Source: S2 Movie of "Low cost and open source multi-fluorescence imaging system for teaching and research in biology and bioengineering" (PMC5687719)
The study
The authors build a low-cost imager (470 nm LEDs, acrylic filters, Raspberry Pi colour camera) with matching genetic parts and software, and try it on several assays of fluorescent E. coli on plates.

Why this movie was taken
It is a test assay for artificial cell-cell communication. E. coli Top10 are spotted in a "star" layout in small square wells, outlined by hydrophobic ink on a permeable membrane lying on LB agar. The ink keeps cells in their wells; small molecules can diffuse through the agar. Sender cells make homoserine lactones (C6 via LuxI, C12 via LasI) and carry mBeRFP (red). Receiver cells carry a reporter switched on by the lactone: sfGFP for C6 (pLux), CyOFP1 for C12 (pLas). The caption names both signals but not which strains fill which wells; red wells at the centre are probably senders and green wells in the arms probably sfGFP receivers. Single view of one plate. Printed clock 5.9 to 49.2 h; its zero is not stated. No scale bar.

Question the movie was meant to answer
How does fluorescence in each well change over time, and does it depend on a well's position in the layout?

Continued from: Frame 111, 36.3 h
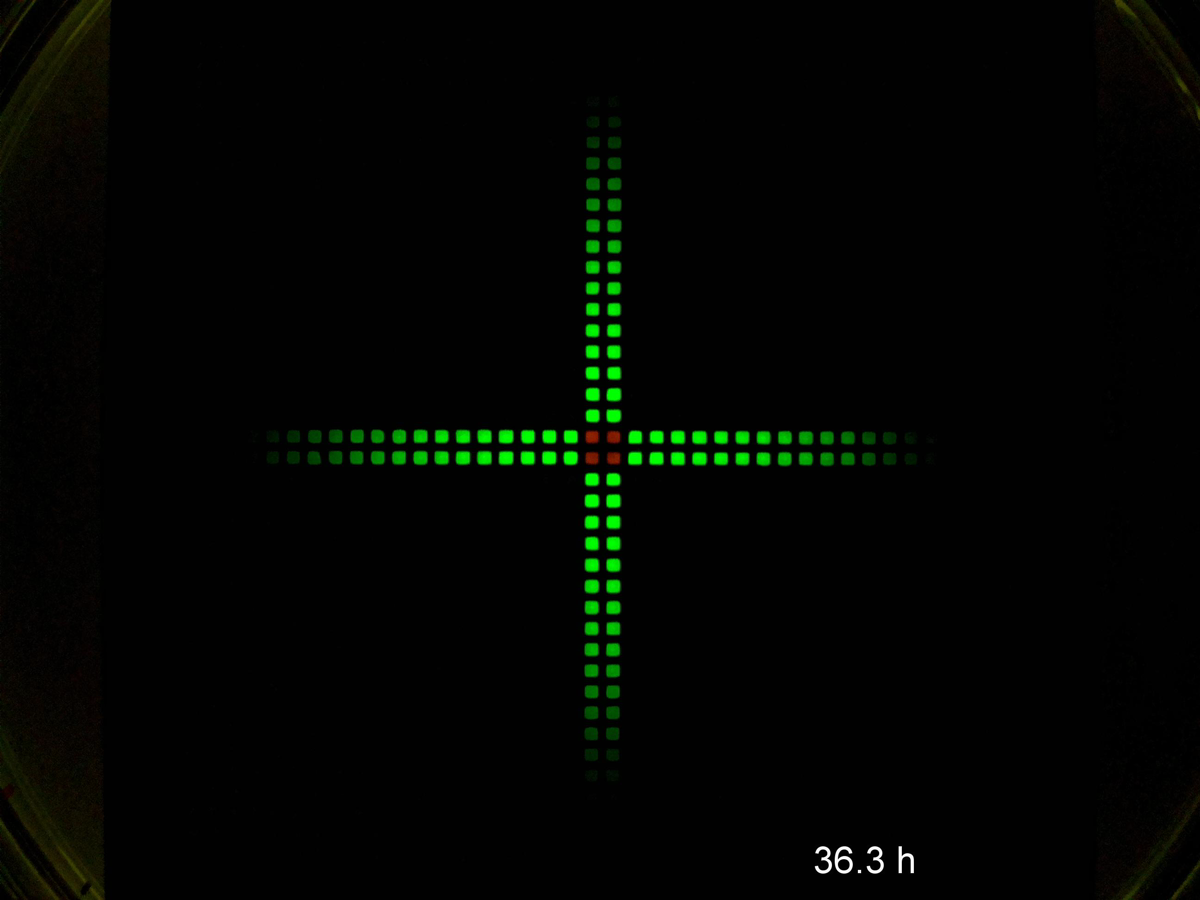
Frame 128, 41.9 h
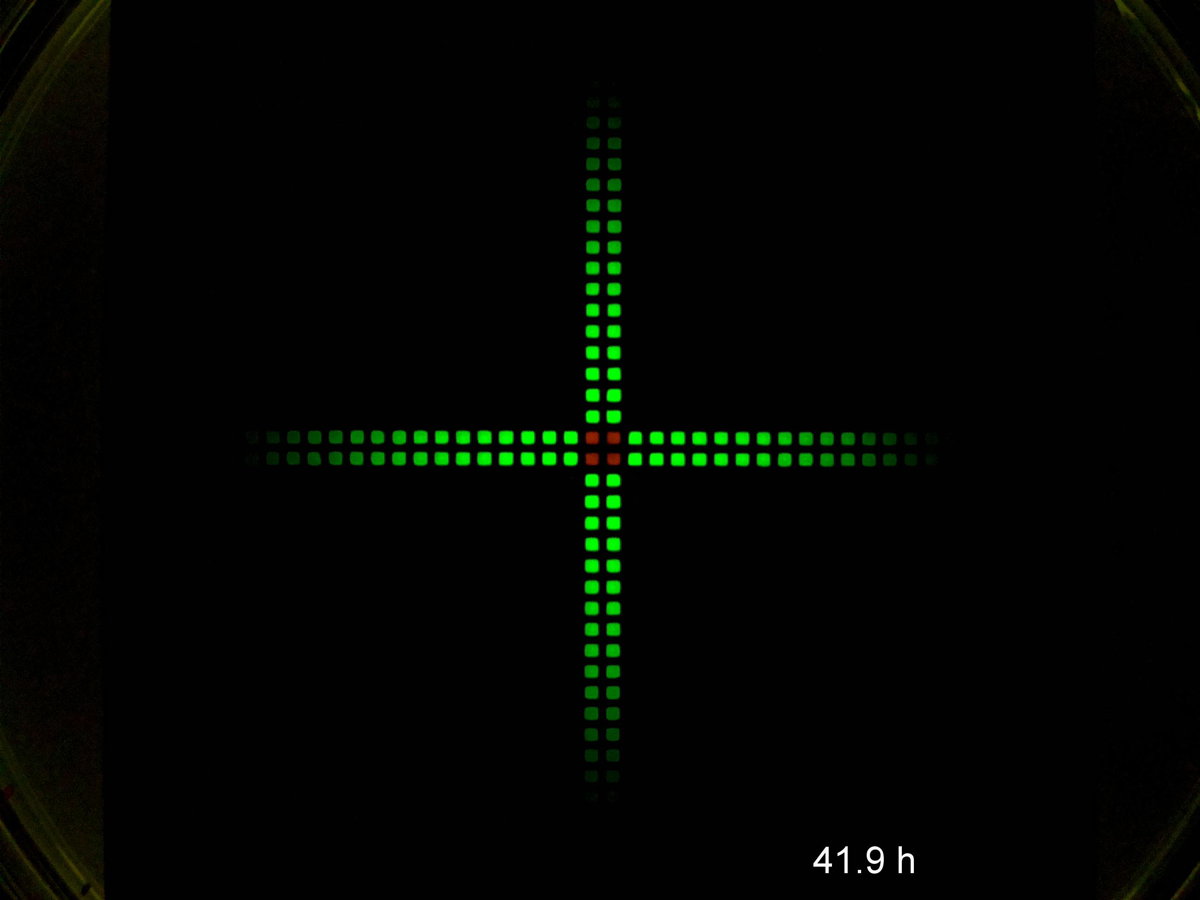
The receivers have nearly stopped changing, and the response is now creeping only at its outer limit. Over 5.6 h the faint sfGFP edge gains only about 0.3 to 0.6 of a well in each of the four arms, mostly as cells already at the edge strengthen. Square-root spreading would predict about 1.2 wells, so the response is falling clearly short of simple spreading from a steady source, although the edge alone does not identify the cause.

Mid-arm receivers now change little while still far dimmer than the inner wells. A camera limit therefore cannot explain their plateau. These cells have probably become nutrient-limited and make little new protein, or local lactone has stopped rising, holding pLux at partial induction. Stable sfGFP also keeps a record of past expression: in non-growing cells it would persist even if lactone were falling, so steady fluorescence does not show that the signal is steady. Likewise, unchanged sender mBeRFP does not show continuing lactone synthesis.

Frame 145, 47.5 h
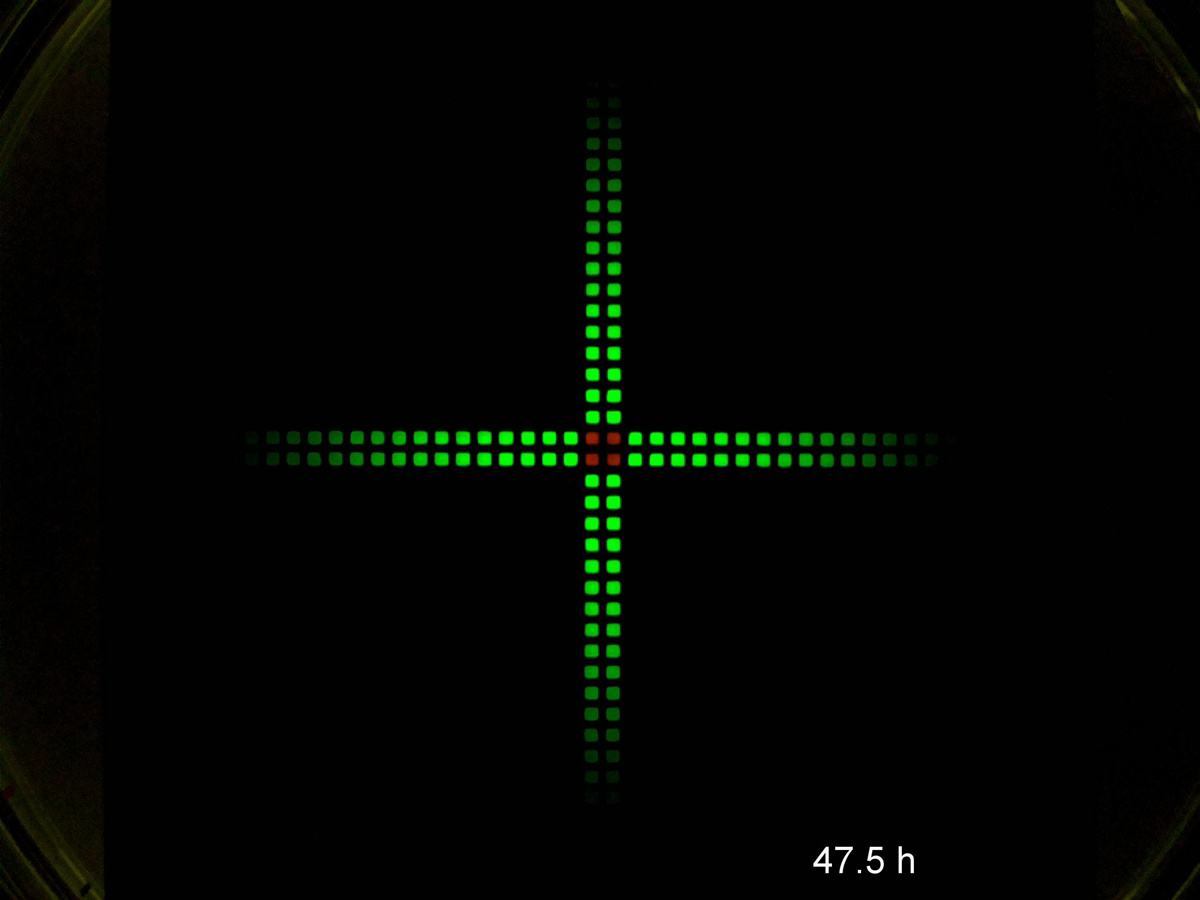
The receivers have almost stopped changing, leaving a standing gradient of sfGFP that records their distance from the senders. Over 5.6 h, cells at the edge strengthen only slightly, and the lagging side arm shows at most a trace of sfGFP one well farther out, too faint to call a firm advance. The edge gains about a quarter of a well where square-root spreading would predict about one, so diffusion with steady lactone supply and fully responsive cells no longer describes the system.

No well visibly dims, so sfGFP is not being lost faster than it is replaced, as expected for a stable protein in cells that hardly grow. The gradient could reflect the lactone dose at each well. It could also reflect timing: distant cells probably received the signal later, when they had less capacity left to make protein, so even a similar final dose would yield less sfGFP. Fluorescence alone cannot separate these. Sender mBeRFP is nearly unchanged.

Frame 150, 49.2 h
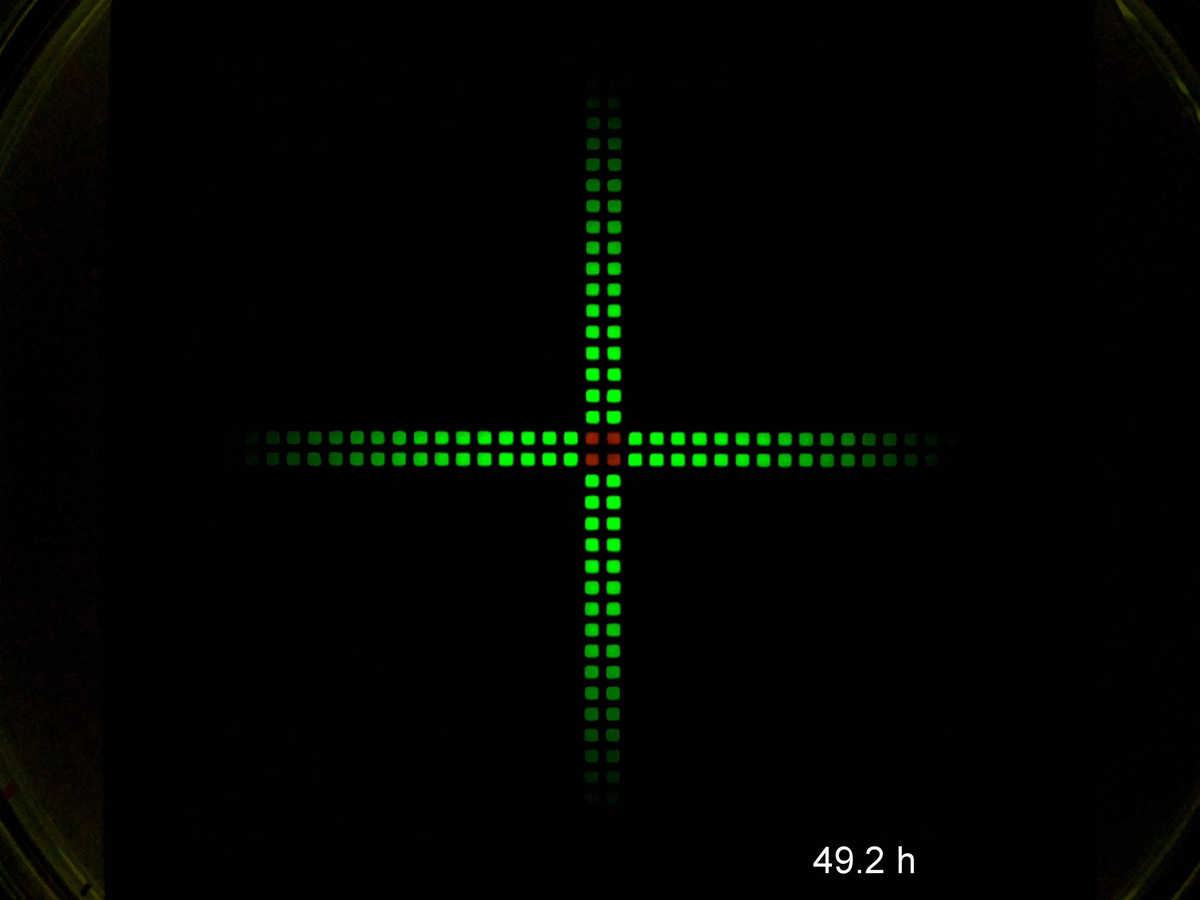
The receivers show no clear change over this last 1.7 h: the sfGFP gradient stands, and the faintest edge wells differ no more than they flicker from moment to moment. Square-root spreading would predict only about 0.3 well here, so a still edge does not show that lactone has stopped moving. Sender mBeRFP is also steady.

Across the movie, each receiver's response clearly depended on its distance from the senders: nearer wells switched on earlier and ended brighter, while the outward wave slowed from about one well per hour to almost nothing. A diffusing lactone explains that order in all four arms, with the one-well lag of one side arm probably reflecting local differences in supply or growth. What set the final gradient remains open, whether lactone dose, late arrival in ageing cells or both. Separating these would need sfGFP measured against cell number or a constitutive reporter in the same receivers, and a sender-free control would test leaky pLux directly.

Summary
Engineered E. coli pass a message along four arms of wells through the agar beneath them. Sender cells, probably in the four central wells, carry mBeRFP and make a homoserine lactone. It diffuses outward while the ink holds the cells in place. In the receivers, LuxR bound to C6 would switch on pLux and so sfGFP; the reporter signal fits this pair, though the strains were not confirmed.

The first receivers next to the centre become detectable at about 3 to 5 h. At 5.9 h only the nearest three to five receiver pairs express detectable sfGFP. The limit of response reaches pair 9–10 by 13.9 h, 13–14 by 25.1 h, 15–17 by 41.9 h, and barely farther by 49.2 h. Its pace falls from about one well per hour to almost none. Inner receivers become similarly bright first, while outer ones stay graded. Uneven early mBeRFP largely evens out among the senders by 13.9 h, roughly doubles again by about 36 h, then levels off. By then, stable sfGFP in probably non-growing receivers records their past induction.

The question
The movie answers clearly that receiver fluorescence depends on position, but only partly explains why. Nearer receivers switch on earlier and end brighter in all four arms: compare 5.9, 13.9 and 25.1 h for the order, and 41.9 and 49.2 h for the nearly fixed gradient. Early exceptions, such as a weak innermost pair, largely even out by 19.5 h. Sender wells brighten until about 36 h, then level off. A lactone spreading from the centre is the best explanation, but no sender-free plate is shown. Well brightness combines cell number with expression per cell, and from about 25 h the innermost two or three pairs reach the top of the camera's range, which hides any difference among them.

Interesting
First, the response stalls more than simple spreading predicts. From 25.1 to 49.2 h, square-root growth of reach would add over five wells; about two and a half appear. Brighter levels of the gradient stall as well, so this is not only a detection limit. Steady release into thin agar should not stall like this. From about 25 h, near and far receivers below the camera's limit slow together, each gaining roughly half as much as in the previous 5.6 h, and sender mBeRFP levels off over the same hours. Ageing, nutrient-limited cells across the plate are therefore the likeliest cause, though falling lactone supply or stability could add. Moderately sure. The printed grid extends about two wells past the last response, but how many were filled is unknown. Test: add lactone to distant wells late.

Second, one arm of each opposite pair ends half a well to a well ahead of the other, and both leaders touch the sender well that was brightest at 5.9 h. Early supply is an unlikely cause: the side arms draw level at 13.9 and 19.5 h and separate again only from 25 h, at the outermost responding wells, while the lead in the other two arms appears only from 13.9 h. Local cell number, growth or uneven lighting fits better. Low confidence. Test: rotate the plate and vary which sender well is fullest.

Third, some innermost receivers start weaker than their outer neighbours, then catch up. Uneven spotting is likely; competition with senders for nutrients is possible. Low confidence. Test: replicate plates with a constitutive reporter in the receivers.

